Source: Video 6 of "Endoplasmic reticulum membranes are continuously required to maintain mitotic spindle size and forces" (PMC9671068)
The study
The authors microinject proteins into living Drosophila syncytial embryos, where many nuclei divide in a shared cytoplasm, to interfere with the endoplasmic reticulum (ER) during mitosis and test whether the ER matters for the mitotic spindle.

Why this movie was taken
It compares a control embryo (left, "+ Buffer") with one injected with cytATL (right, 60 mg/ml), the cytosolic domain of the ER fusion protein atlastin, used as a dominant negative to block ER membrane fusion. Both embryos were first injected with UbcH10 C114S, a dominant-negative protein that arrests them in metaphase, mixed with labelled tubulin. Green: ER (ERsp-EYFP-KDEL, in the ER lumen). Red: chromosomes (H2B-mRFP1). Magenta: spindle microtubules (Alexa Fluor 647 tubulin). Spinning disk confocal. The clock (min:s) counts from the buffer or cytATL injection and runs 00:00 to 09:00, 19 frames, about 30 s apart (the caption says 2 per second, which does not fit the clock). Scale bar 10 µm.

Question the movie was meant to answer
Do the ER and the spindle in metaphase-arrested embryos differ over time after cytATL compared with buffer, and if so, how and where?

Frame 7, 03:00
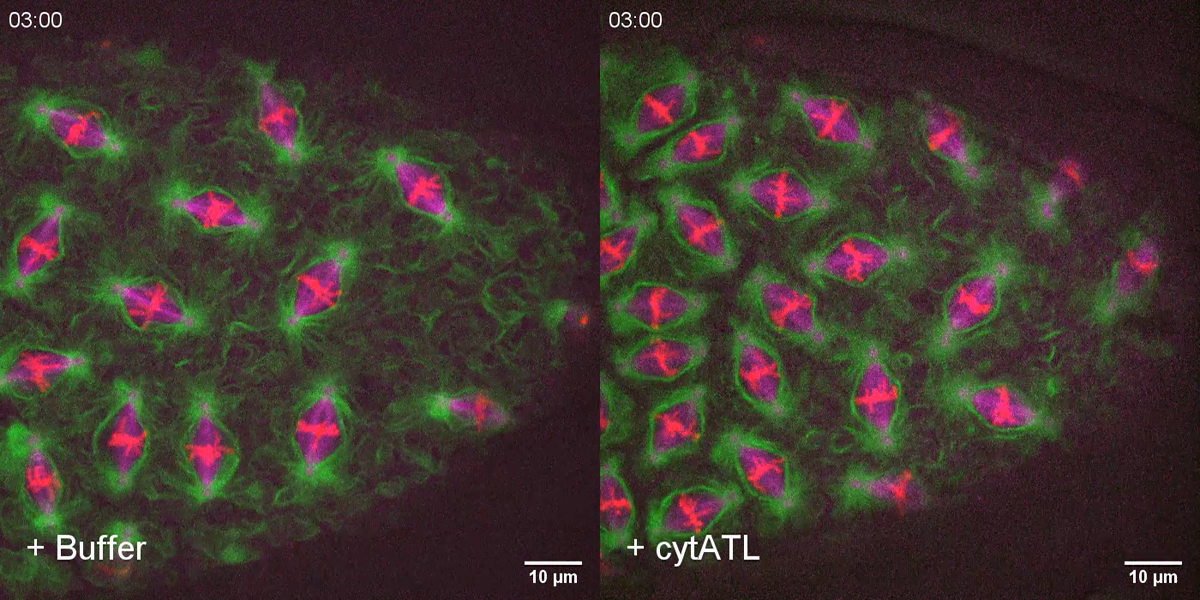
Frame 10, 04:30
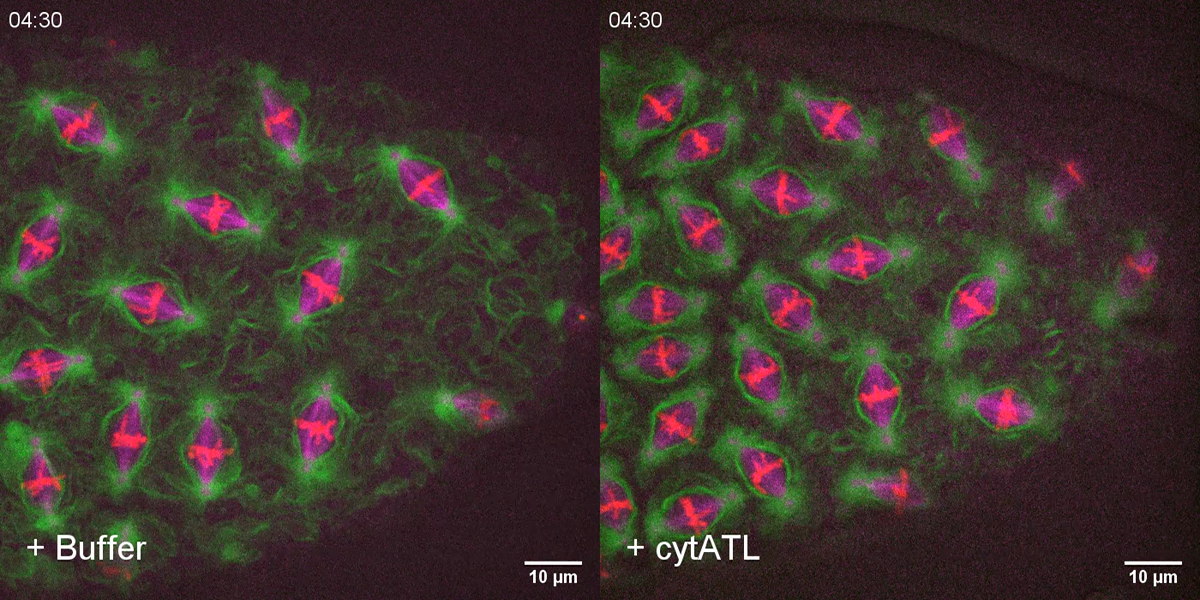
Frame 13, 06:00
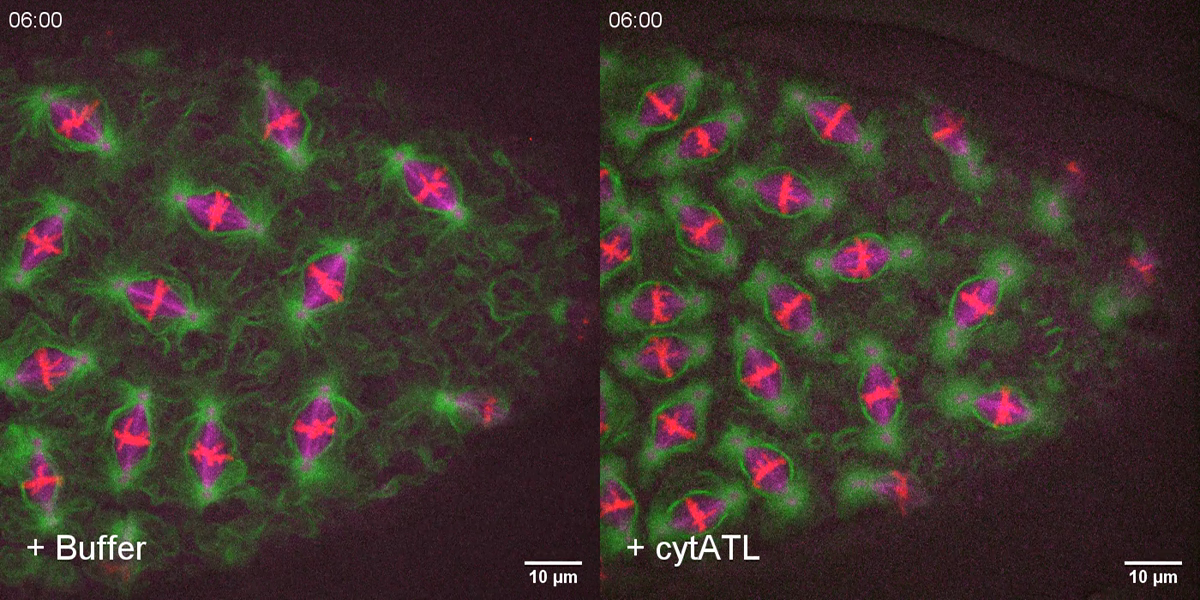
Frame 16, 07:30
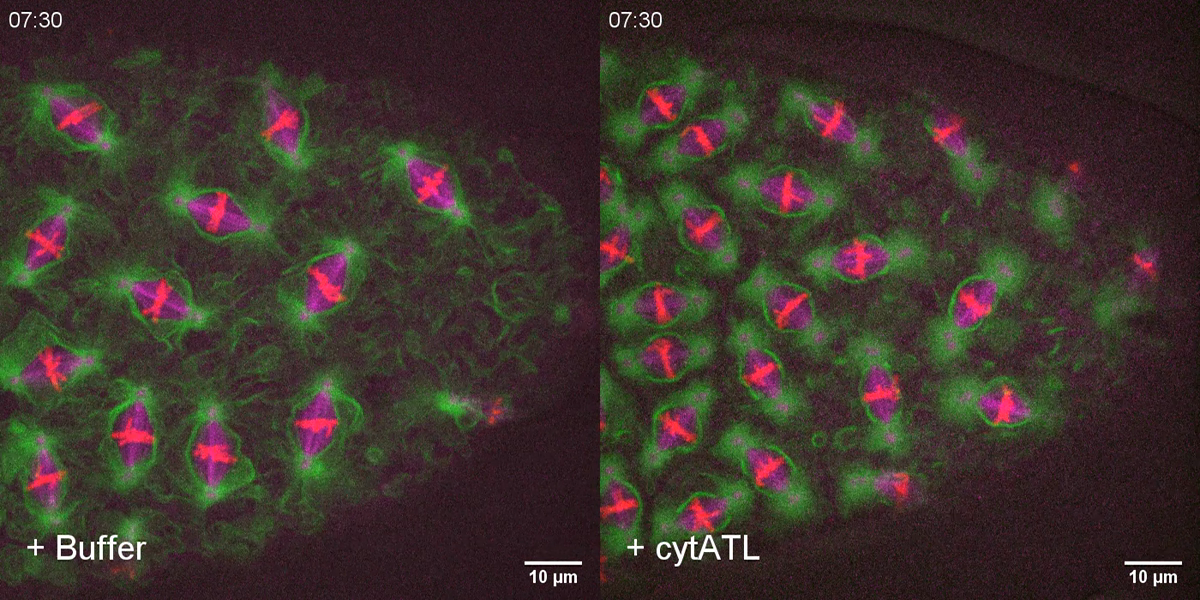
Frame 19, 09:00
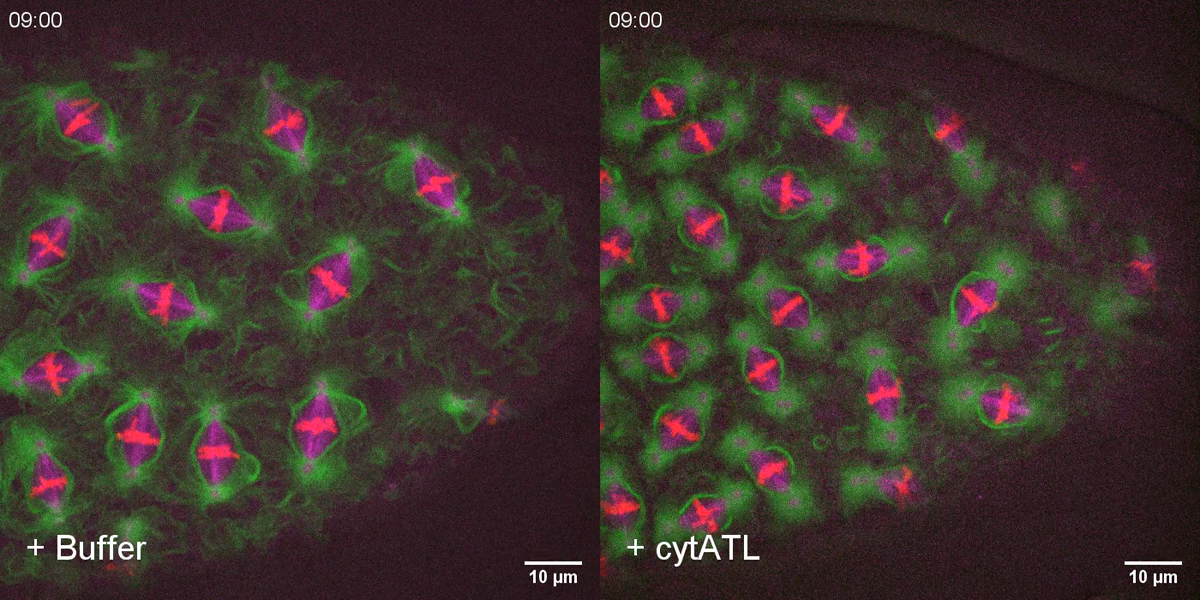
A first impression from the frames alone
Envelope pockets arise on the flank of a pole, where polar ER strands meet the rim. In the close-ups the first pocket lies beside one pole of a lower spindle. The neighbour's arch starts close to one of its poles, and later lifted rims also begin near a pole and not evenly around the equator. Before the neighbour's arch forms (about frames 9-11), a thick strand already curves from that pole along the spindle flank, and it seems to continue into the outer edge of the bulge. Inference: bulges may form when a polar strand or sheet joins or peels along the envelope, rather than by uniform inflation. That would make the pole the entry point for extra membrane and would connect with the lack of large bulges on most cytATL envelopes.

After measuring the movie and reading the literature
ER pockets grow on metaphase-arrested fly spindles
When fly embryo nuclei are held in metaphase, the ER wrapped around the spindle grows ER-filled side pockets; in this embryo 7 of 9 lie toward a pole, but over four embryos only 21 of 44 do, and a strand from a pole was seen becoming a pocket wall in just one of 16 pockets followed, so the pole is not shown to be where the membrane enters.

First, what could not be tested. The proposal that polar ER feeds the pockets needs ER marked at the pole and followed, onset positions in 3D, and a counted comparison with fusion block. Single-plane movies cannot supply the first two, and I did not formally count the third. The positional counts do not favour the proposal as a general rule.

What is seen: the early fly spindle sits inside a shell of ER, with more ER round each centrosome. In metaphase arrest this shell grows side pockets, in this embryo and in three of three other buffer embryos viewed. There are no jumps or saturation. The two largest measured pockets hold ER lumen marker and no spindle tubulin; a third is nearly hollow. The first pocket starts by frames 3-5, earlier than stated.

Seven of nine pockets in this movie lie in the outer thirds of the spindle axis (p=0.053), but the total over four embryos is 21 of 44, about what even placement would give: 8 of 11 in V5, 4 of 10 in V10, and 2 of 14 in V9, where spindles stretch after cohesin cleavage and pockets are equatorial. Four of five hand-chosen pockets grew mainly on the pole side; the fifth gained more near the other pole. The automated ring test showed no bias but matched a marked pocket in only 7 of 15 spindles, so I do not count it.

Of 16 pockets followed, two closed under a strand already present. In the neighbour the strand is rooted at the pole, with its tip free at frames 7-12 and closed at frames 13-14. In the central spindle a cytoplasmic strand met the flank, not the pole. None of eight in V5 did this; several there began as a thickened rim that became two walls, and one arc lay beside its envelope for 14 frames without closing. Bulges also persist on some cytATL envelopes, mostly near the equator.

My best account, about 55%, is that surplus ER sheet layers onto or splits from a locally slack envelope. Layering, fusion and flow are inferred. Folds from other depths remain possible. Polar supply as the main route is about 15%.

Fig 3B shows pockets without labels, apparently in the V5 embryo; Fig 4B's chosen spindle is smooth. I read only the first third of the text, and Fig 5 stayed unopened when calls ran out. The nearest opened work is ER-sheet insertion into interphase nuclear envelopes of the same embryos (PMC4967450); polar cisternal ER joined to a spindle sheath is also known (PMC4331435). What is left as new is slow pocket growth during arrest, with one clear polar-strand event.

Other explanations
(1) Out-of-plane folds or sheets moving into the focal plane: for, single plane, drift, several spindles leave focus; against, smooth growth over minutes beside an in-focus rim. About 25%, at least for some pockets. (2) The reader's account, polar strand joins or peels and feeds the pocket: for, 1 of 16 clearly polar strand plus 1 of 16 non-polar strand, near-pole growth in 4 of 5 chosen pockets; against, 14 of 16 without such a sequence, 21 of 44 pole-side positions, equatorial V9. About 15% as the main route. (3) Swollen lumen of the envelope cisterna: for, lumen marker in the pocket; against, filling dimmer than the walls, angular outlines. About 15%, may overlap with the best account. (4) Slack made by spindle shape change: V9 spindles stretch after cohesin cleavage and their pockets are equatorial; suggestive, one embryo. (5) Atlastin-dependent fusion needed: bulges or loops are still present on cytATL envelopes, clear on 2 spindles at the last V5 frame and at least 3 at 07:30 in V9, mostly near the equator. They look smaller and fewer, but were not formally counted against buffer, and cytATL envelopes also shrink. So a complete requirement is unlikely, a partial one untested.

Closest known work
Nearest opened: PMC4967450 (passages). Same: Drosophila syncytial embryo, ER sheets dock on the nuclear envelope, make concealed compartments and redundant envelope, insert in 1-2 min. Different: interphase, pore-bearing annulate lamellae, no pole bias, no spindle. Also opened: PMC4331435 (passages): metaphase ER forms folded cisternal sheets at poles connected along the spindle as a sheath; no pockets. PMC9671068 (source, in part): pockets visible in Fig 3B, not described in the text read. Not opened, abstracts only: PMC10690056 (Rab1, ER build-up at poles), PMC12495482 (sheet-like ER round the C. elegans meiotic spindle), PMC6713755 (ER focusing at poles). Left as new: slow ER-filled pockets on the envelope in metaphase arrest, with 2 of 16 closing under an existing strand. Six searches found no description; they match titles and abstracts only.

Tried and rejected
Ring/angle test: no bias, but its peak matched a marked pocket in only 7 of 15 spindles, so its negative is not usable; my first statement that it found the visible pockets was too strong. Uniform-placement test: depends on my hand marks, late positions and an arbitrary 0.15-0.85 null. Flank kymographs: 5 chosen pockets, interpolated poles, one with a larger gain at the other pole. cytATL ring values (0.067 near poles, -0.118 flank, -0.069 equator) mostly follow envelope shrinkage and are not used. A claim of constant envelope area was dropped (-16% to +22%). V1 viewed only at low zoom; V4 not viewed; movies are compressed.

